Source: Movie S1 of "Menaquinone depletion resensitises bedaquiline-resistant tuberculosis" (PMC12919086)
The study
The authors optimise a chemical series against M. tuberculosis, look for its target, and test the compounds alone and with existing tuberculosis drugs in culture and in animals. JNJ-6887 is one of the optimised compounds.

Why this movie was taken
It follows the fate of individual bacteria, which colony counts cannot do. M. tuberculosis expressing TdTomato (red fluorescent protein) was grown in a microfluidic device in 7H9 broth (0-75 h), then given 1 µM JNJ-6887 (76-267 h), then drug-free 7H9 (washout, 268-336 h). This file starts at 76 h, so the growth before drug is not included. Images were taken every 1 h in phase and red channels (Ex 555/Em 590 nm); the frames appear to show mainly red, and whether phase is overlaid is unsure. Three panels, 1, 2 and 3, are three separate positions from the same experiment. Medium is printed top left, hours elapsed bottom left. Scale bar 5 µm.

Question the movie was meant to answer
What happens to individual bacteria during exposure to JNJ-6887 and after it is removed?

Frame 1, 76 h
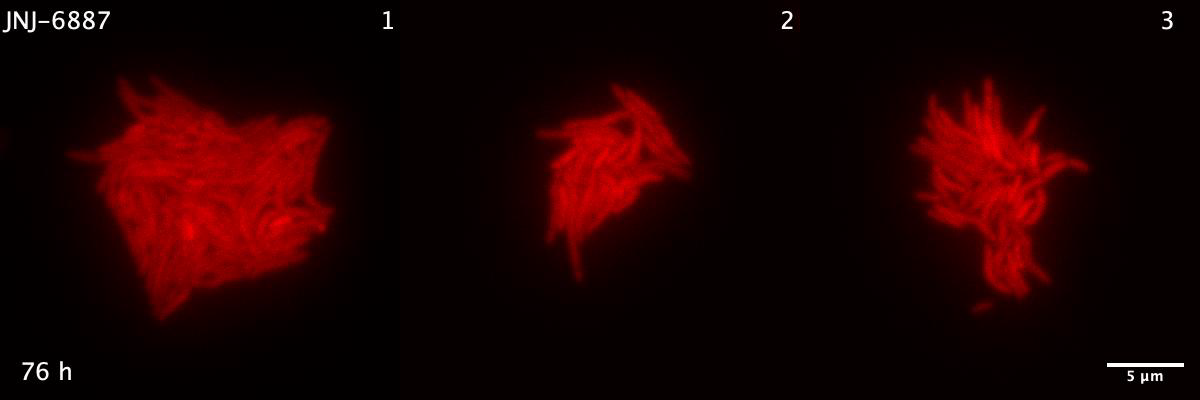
Each of these three positions holds a microcolony of *Mycobacterium tuberculosis*, probably descended from one or a few founder cells during the 75 h in drug-free broth, which this file does not include. In other work, these rods elongate by inserting new wall at their poles and divide roughly once a day. Daughters tend to stay together, held by their waxy, mycolic acid-rich envelope, so growth produces packed mats rather than dispersed cells.

TdTomato fills the cytoplasm and so reports cells that have made the protein and kept it in. Because the protein is stable, a cell that stops growing or dies without leaking could stay bright. Colony expansion, lysis and regrowth will therefore say more about fate than brightness alone.

JNJ-6887 has only just arrived, so this is effectively the pre-drug state. The rods are fluorescent and mostly intact in outline, aligned side by side in bundles with tips projecting at the rim, as expected from recent growth in confinement. Colony 1 is the largest and most crowded, probably from more founders or faster early growth; its brighter patches may be overlapping cells. The experiment now asks whether 1 µM drug merely halts these bacteria or destroys them, and whether any resume growth after washout.

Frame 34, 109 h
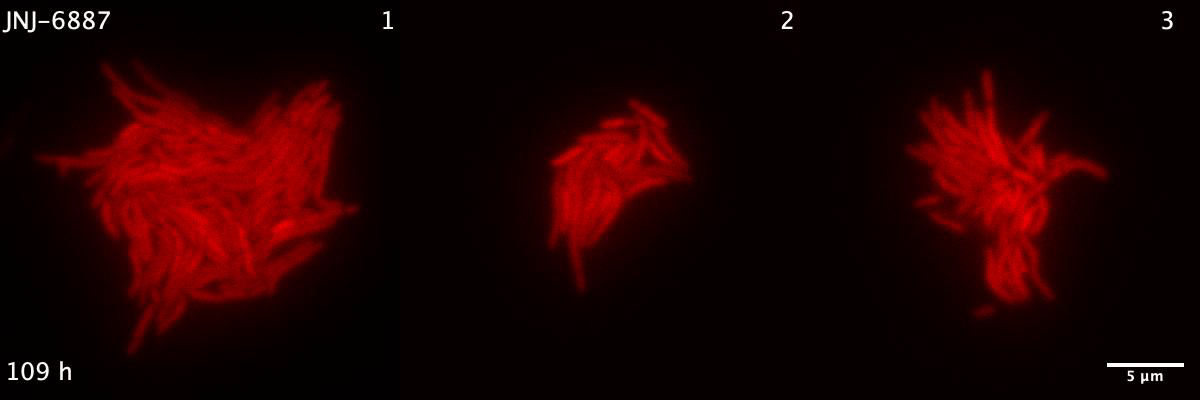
The bacteria keep growing at a falling rate under JNJ-6887, and losses begin before growth has stopped. Colony 1's fluorescent area rises by about a fifth by 98 h, then only slightly more by 109 h, with tips on every side still creeping outward. Colony 3 gains about 8% and its side-projecting rod lengthens or slides out; colony 2 gains about 4%. All fall well short of the doubling or more expected in 33 h, since *M. tuberculosis* divides about every 20 h (PMC4080330). This gradual slowing suggests that cells finish elongation already under way, or that the target's product takes time to run down.

Colony 2 loses the first rod, at its top, between 101 and 102 h, and its upper-left rod between 106 and 107 h. All three colonies lose cells between 106 and 109 h: a bright patch in colony 1 vanishes to reveal separate rods, supporting overlap as its cause, the mat opens at its lower right, and gaps appear around colony 3. Lysis with TdTomato leakage could explain this, but so could detachment in flow. Most cells still retain TdTomato, so widespread lysis has not occurred, though retention does not prove viability.

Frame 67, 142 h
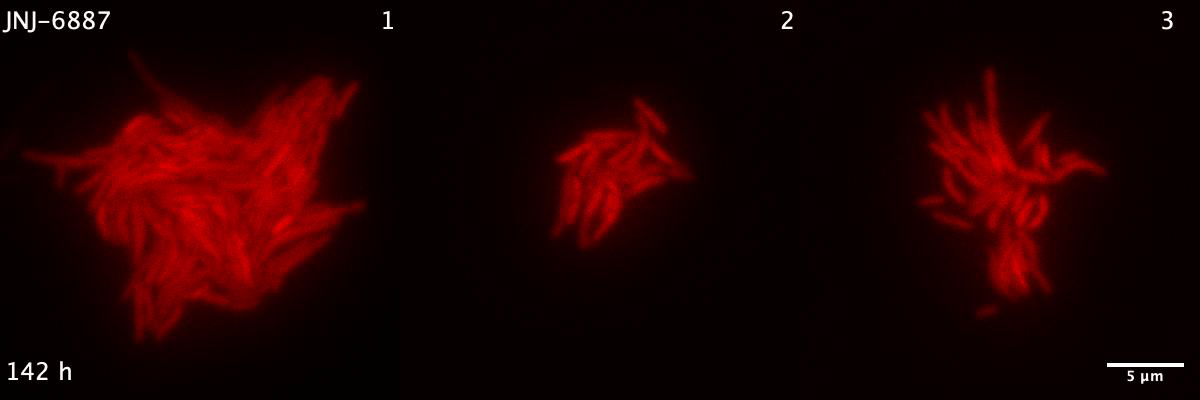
JNJ-6887 now appears to be killing bacteria one cell at a time while growth in colony 1 dies away. Colony 1 reaches its greatest extent, about 30% above its starting area, only near 132 h. A rod at the tip of its right arm emerges at about 115 h and advances roughly 1.4 µm by 136 h, through residual growth or sliding, so arrest took more than two days of exposure. Colonies 2 and 3 do not expand.

Colony 2's bright upper-edge rod goes by 115 h, but it first slides along the edge, at 113 h, so it came loose and may simply have detached. Later losses look different. Its upper-right rod vanishes between 125 and 126 h, and between 129 and 130 h its trailing rod goes and a slit opens in the bundle, while the neighbours hardly move. Colony 3's fan thins mostly by 115 h, then changes slowly, yet its isolated rod stays put. Colony 1 loses rods along its rim between 129 and 141 h. Losses among stationary neighbours favour lysis with TdTomato leakage, though the burst itself is not seen.

The staggered losses suggest that cells reach a lethal threshold at different times, probably reflecting differences in cell-cycle stage, metabolism or envelope state. Whether intact cells can recover remains open.

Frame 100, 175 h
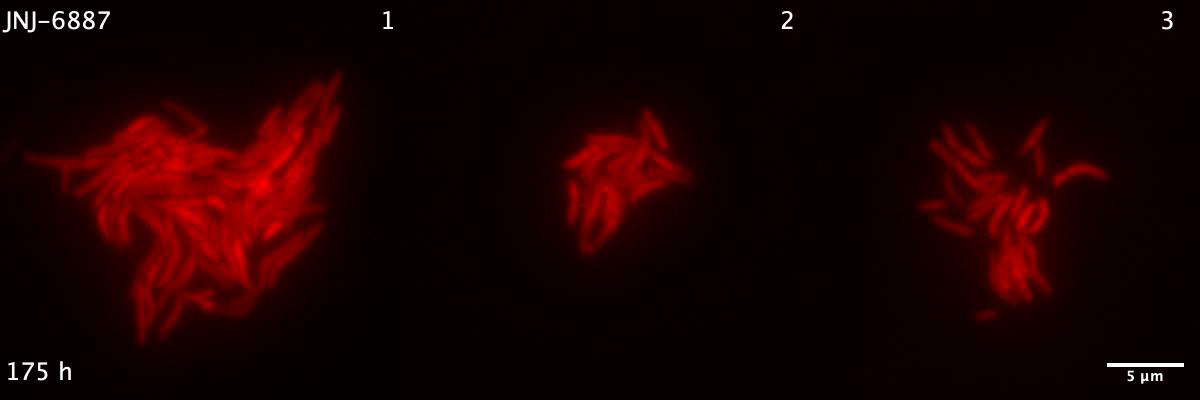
JNJ-6887 keeps killing bacteria sporadically in all three colonies. In colony 3 a long bent cell, roughly 10 µm, disappears whole between 157 and 158 h, while the curved rod touching its end stays put. Loss along its full length within an hour suggests one continuous cytoplasm that emptied of TdTomato, with the survivor already sealed off by a septum; detachment is less likely but possible. That length, several times a typical *M. tuberculosis* cell, may reflect growth without division, though two overlapping cells could look similar. A rod lying against the curved one had gone by 154 h.

More of colony 3's fan goes by 175 h, and a rod on its left dims in place over several hours, consistent with leakage. Colony 1 loses its long upper projection by 162 h and a right-hand one by 170 h, and gaps open inside the mat, so deaths are not confined to its rim. Colony 2 loses a lower-left rod between 142 and 143 h, then barely changes. Colony 1 has stopped expanding and no survivors clearly regrow into the gaps, so growth is now held in check everywhere.

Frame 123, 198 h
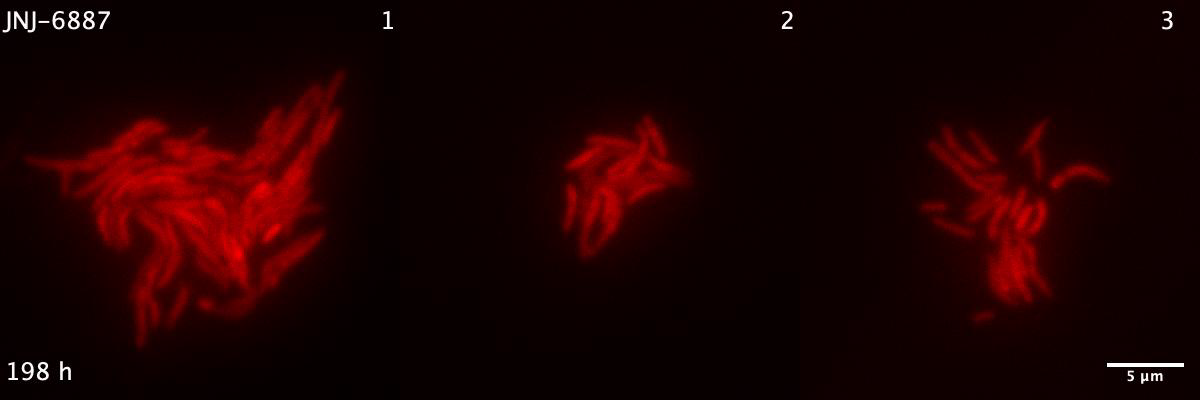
JNJ-6887 is still killing bacteria a few at a time after about 120 h of exposure, and most of the visible losses are now in colony 1. The bent rod on its upper edge fades in place, fastest from about 180 to 186 h, leaving a short stub. Fading over hours while neighbours keep their TdTomato fits slow leakage through a failing envelope better than detachment, so death here need not be an abrupt burst. The stub may be a separate cell or a compartment sealed by a septum.

Other cells empty within an hour. Colony 1 loses a rod from its lower-left bundle at 179 h and one from its lower edge by 183 h. Between 193 and 194 h a bright streak in its right arm disappears and a long gap opens, exposing rods that had been hidden by crowding.

Colony 3's already dimmed left rod can no longer be made out. Colony 2 loses one inner rod at about 194 h, and its upper-right rod has slowly tilted upright, a passive shift as support is lost being more likely than growth. The survivors neither clearly elongate nor refill the gaps, so they remain arrested, and their retained fluorescence still cannot show whether they are viable.

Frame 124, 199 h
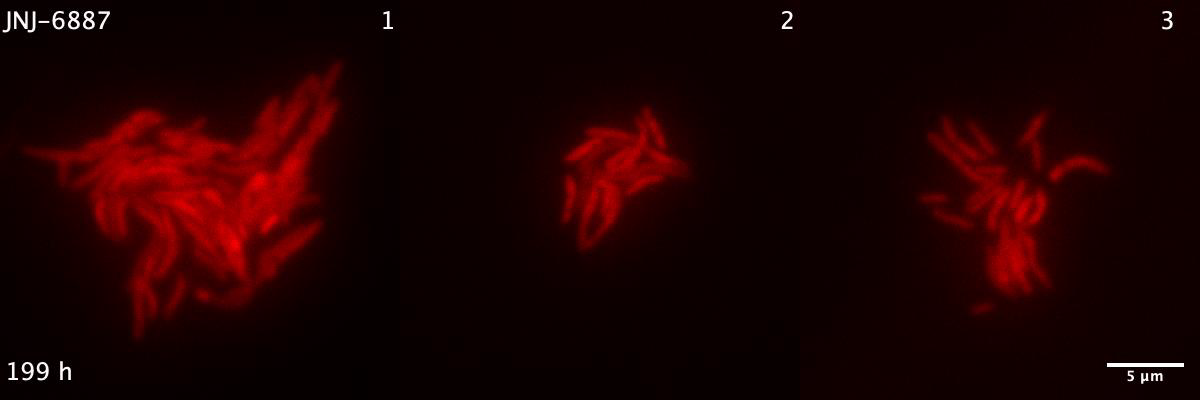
The bacteria did not visibly change over this single hour. The same rods can be followed in all three colonies, including the isolated lower rod and curved rod of colony 3 and the short bright cell in colony 1's right arm, and none clearly loses its TdTomato, lengthens or divides. Colony 1's gaps look softer only because focus has slipped, so they should not be read as regrowth.

An hour without a loss fits the earlier pattern, in which cells failed sporadically, often hours apart, rather than in a synchronous collapse. It is also a small fraction of the roughly one-day cycle known for untreated *M. tuberculosis*, so it cannot by itself distinguish arrest from slow growth. The remaining cells still hold their cytoplasmic protein after about 123 h of JNJ-6887, so their envelopes are probably largely intact, but whether they can recover is still unknown.

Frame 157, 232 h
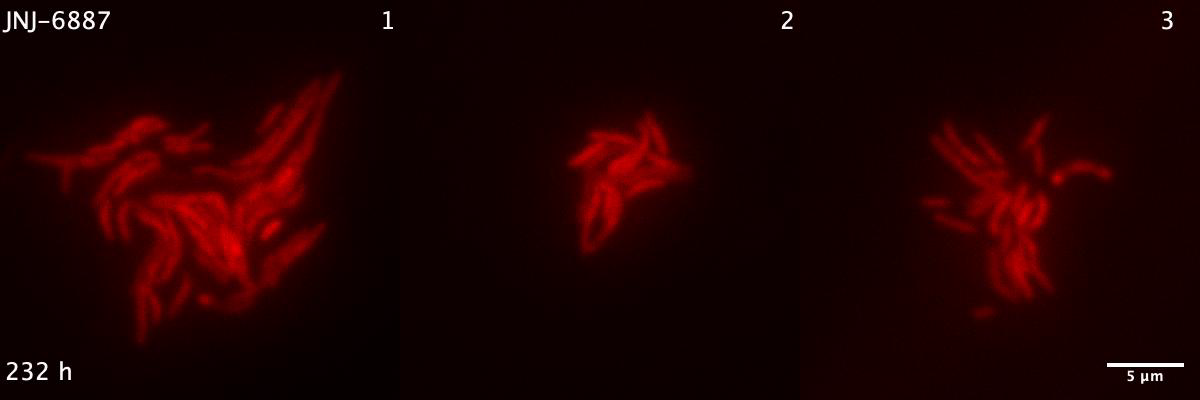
JNJ-6887 is still killing scattered bacteria after about 156 h, with the heaviest losses inside colony 1. The largest comes between 199 and 200 h, when a band of cells goes within an hour and leaves a long gap between the upper bundle and the central mass. Rods in its upper right arm and upper middle follow at 202 and 205 h, and others at its left and right at 209-210 h. A bridging rod empties at 220 h, and a tapering rod dims from about 227 h. The bacteria beside them hardly move, which again favours lysis with TdTomato leakage over detachment, and shows that crowding did not shield interior cells. Adjacent deaths within about ten hours could reflect related cells in similar states, though that is a guess.

Colony 2's lower-left rod dims from 210 h and is gone by 216 h, another gradual leak. Colony 3's lower bundle thins at 202 h, while its curved rod survives with a bright spot at its inner end and, by about 204 h, a fainter one at the other. Spots at both ends suggest cytoplasm condensing at the poles, although a small neighbouring cell could make the brighter one.

No survivor clearly elongates or divides, so losses go unreplaced; whether those remaining can regrow awaits washout.

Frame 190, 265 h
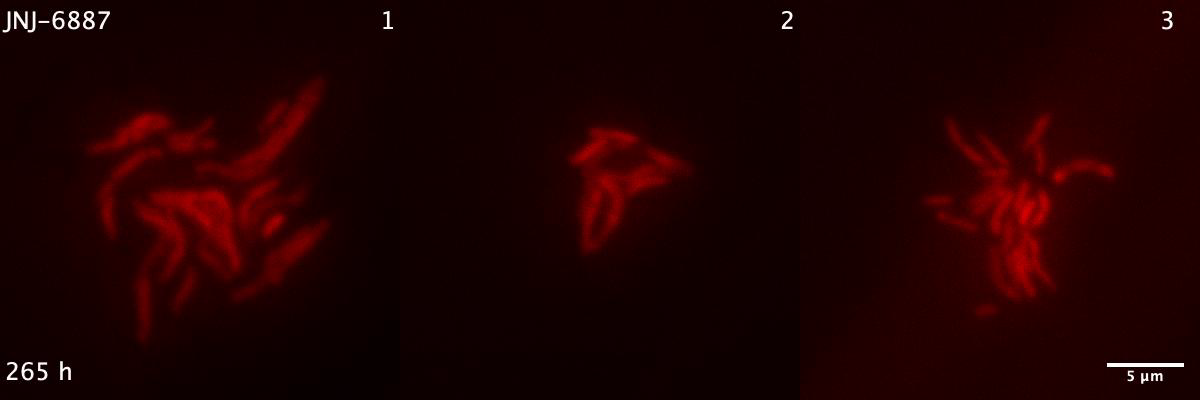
JNJ-6887 is still killing bacteria as the exposure nears its end, and colony 1 again loses the most. The long outer rod of its right arm vanishes with the bright patch at its base by 238 h, uncovering curved rods that stay put. The far-left projection goes by 243 h, and a lower-left rod and a bright central patch by 248 h. By 254 h one of two paired rods on the left is gone and the lower edge has broken up. Further losses there are then hard to find, although a pause of 11 h is too short to show that killing has ended.

Colony 2 loses its upright rod by 243 h, then thins inside until a clear hole is open by 265 h. Colony 3 loses one rod from its fan by 243 h, but its curved and isolated rods persist.

Such uneven survival could reflect tolerance, chance or dead cells retaining TdTomato. No survivor clearly elongates, and washout, due at 268 h, will test which can recover.

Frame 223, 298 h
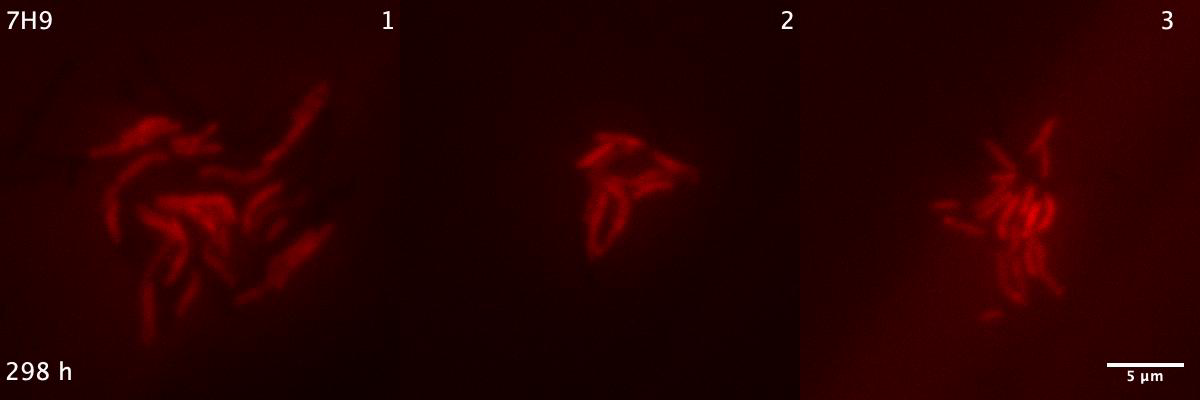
The bacteria go on dying after JNJ-6887 is washed out, and none clearly resumes growth in 30 h of drug-free 7H9, more than one normal division cycle. Colony 1 loses a central rod between 266 and 267 h, just before the switch, then a thick rod in its right arm between 276 and 277 h. Colony 3's lower bundle thins at 288 h, while colony 2 holds its rods and its hole.

Three rods then go between 293 and 294 h: colony 3's curved rod and an outer fan rod, and colony 1's small outer rod. All three positions had jumped together at 293 h, so a disturbance could have detached them or ruptured weakened envelopes. The curved rod's bright spot vanished with it, favouring condensed cytoplasm over a neighbour. Colony 1's short bright cell drops to a faint trace between 297 and 298 h, which suggests leakage.

By 298 h dark shadows stand out against a brightening background in places colony 1's rods used to fill, including the branched outline of the far-left projection lost by 243 h. Those bodies probably emptied and stayed put, as lysis without disintegration would leave them.

Continued loss probably reflects damage already done, or drug retained in cells or on its target. Survivors could still be in a long recovery lag, known in *M. tuberculosis* as a post-antibiotic effect (PMC13128115).

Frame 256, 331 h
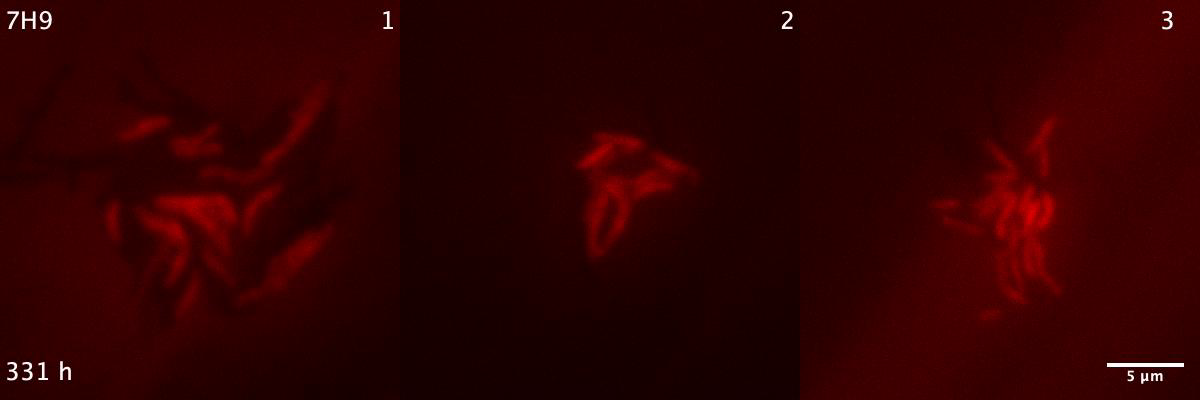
The bacteria still die rather than recover, now 63 h after JNJ-6887 was removed, and colony 1 accounts for nearly all the losses. Its downward-pointing rod goes between 298 and 299 h. On its right side, the inner of two curved rods and the faint trace of the short bright cell vanish together between 305 and 306 h. After a quiet stretch, the upper part of the long curved rod on the left vanishes between 321 and 322 h, while its lower segment keeps its TdTomato in place. That split suggests two cells or sealed compartments, one of which leaked. The upper-left rod's outer portion goes at 327 h.

The dark shapes sharpen as the background brightens, and many retrace bacteria that had earlier lost TdTomato: colony 1's upper-left and far-left projections and, more faintly, colony 2's trailing rod and the curved and fan rods that colony 3 lost at 294 h. Emptied cell bodies still in place, excluding fluorescent material, would explain this. It favours leakage over detachment for those cells, including the cluster that followed the jolt.

Colonies 2 and 3 barely change. No survivor clearly elongates or divides, despite time for two or more normal cycles, so the remaining cells are either dead but sealed or in prolonged arrest.

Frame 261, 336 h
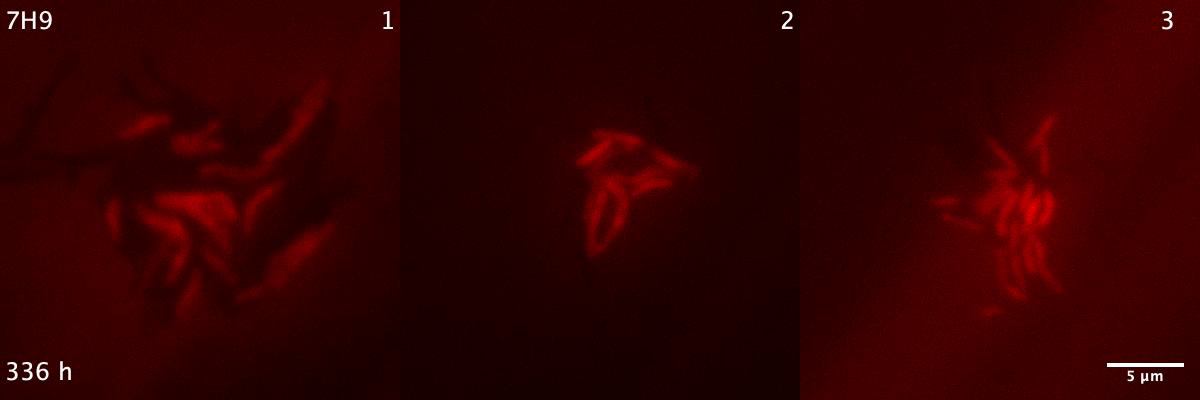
The bacteria show no further deaths and no recovery over these last five hours. In all three colonies the remaining rods hold their positions, lengths and TdTomato, with only slight brightness and focus flicker. Five hours is too short to show that killing has ended, since earlier losses were often separated by longer pauses. The dark shapes also stay fixed on the former outlines of lost bacteria, which makes drifting debris unlikely and fits emptied cell bodies still stuck in place.

Over the whole film, JNJ-6887 slowed growth over about two days, with the first losses appearing before colony 1 stopped expanding, and then emptied cells singly or in small groups, with deaths continuing after the drug left. After 68 h of drug-free 7H9, no visible cell has clearly elongated or divided, so in these three colonies the effect looks lasting rather than a simple reversible arrest. The intact rods may be dead but sealed, or dormant; longer washout or a viability marker would be needed to tell. Without an untreated colony here, contributions from imaging or confinement cannot be excluded.

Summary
*M. tuberculosis* rods elongate at their poles and stay together as packed colonies, while cytoplasmic TdTomato shows which cells keep their contents. At 76 h, as JNJ-6887 arrived, all three colonies were compact. Colony 1 grew by about a fifth by 98 h and crept outward until about 132 h, about 30% above its starting area; colonies 2 and 3 gained under a tenth. Losses began at 102 h in colony 2 and reached all three colonies by 109 h, before growth had fully stopped. Most rods disappeared within an hour; others dimmed over several hours, as colony 1's bent rod did, fastest from 180 to 186 h. Neighbours usually stayed in place, which favours lysis or envelope leakage over detachment, although no burst was seen.

Losses were staggered and thinned the interior of colony 1, notably at 200–210 h and 238–254 h. They continued after washout at 268 h, including three rods at 294 h and further losses in colony 1 until 327 h. Remaining rods neither clearly elongated nor divided by 336 h, when fluorescent area had fallen by about three quarters in colony 1 and roughly half in the others. Delayed, uneven failure probably reflects differences in cell state or accumulated damage.

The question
The movie answers this partly. During exposure, growth slows over about two days and stops, while many bacteria lose TdTomato singly or in small groups, probably through lysis; comparing 76, 132 and 199 h shows this, with heavier losses by 265 h. After removal, losses continue and no regrowth is visible through 68 h of drug-free broth (298 and 336 h), so the effect is not quickly reversed. The movie does not show whether the remaining fluorescent rods are dead or dormant, because retained TdTomato is not proof of viability. A few losses could be detachment, such as colony 2's upper-edge rod, which slid at 113 h before vanishing, and no untreated colony is shown for comparison.

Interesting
1. By 336 h dark shapes mark places where lost bacteria had lain, most clearly colony 1's upper-left projection and branched far-left one, and more faintly colony 3's curved and fan rods lost at 294 h. They are probably emptied bodies excluding fluorescent material, meaning that cells leak without disintegrating or leaving. Confidence is fairly high for colony 1 and moderate elsewhere. Membrane or cell-wall dyes with separate phase images would test this.

2. Colony 3's short isolated rod, about 1.3 µm, kept its TdTomato from 76 to 336 h without clear growth. It may have been non-growing before treatment and so spared from lysis, or it may have died sealed. The persistence is clear, the explanation a guess. Its 0–75 h history, a viability reporter and longer washout would help.

3. Some losses respected sharp boundaries: a roughly 10 µm cell vanished whole at 157–158 h, and part of a curved rod went at 321–322 h while the rest stayed bright. This could mean division is blocked in some cells and septa protect compartments in others. Confidence is low, because overlapping cells look similar. Membrane and septum labelling would test it.

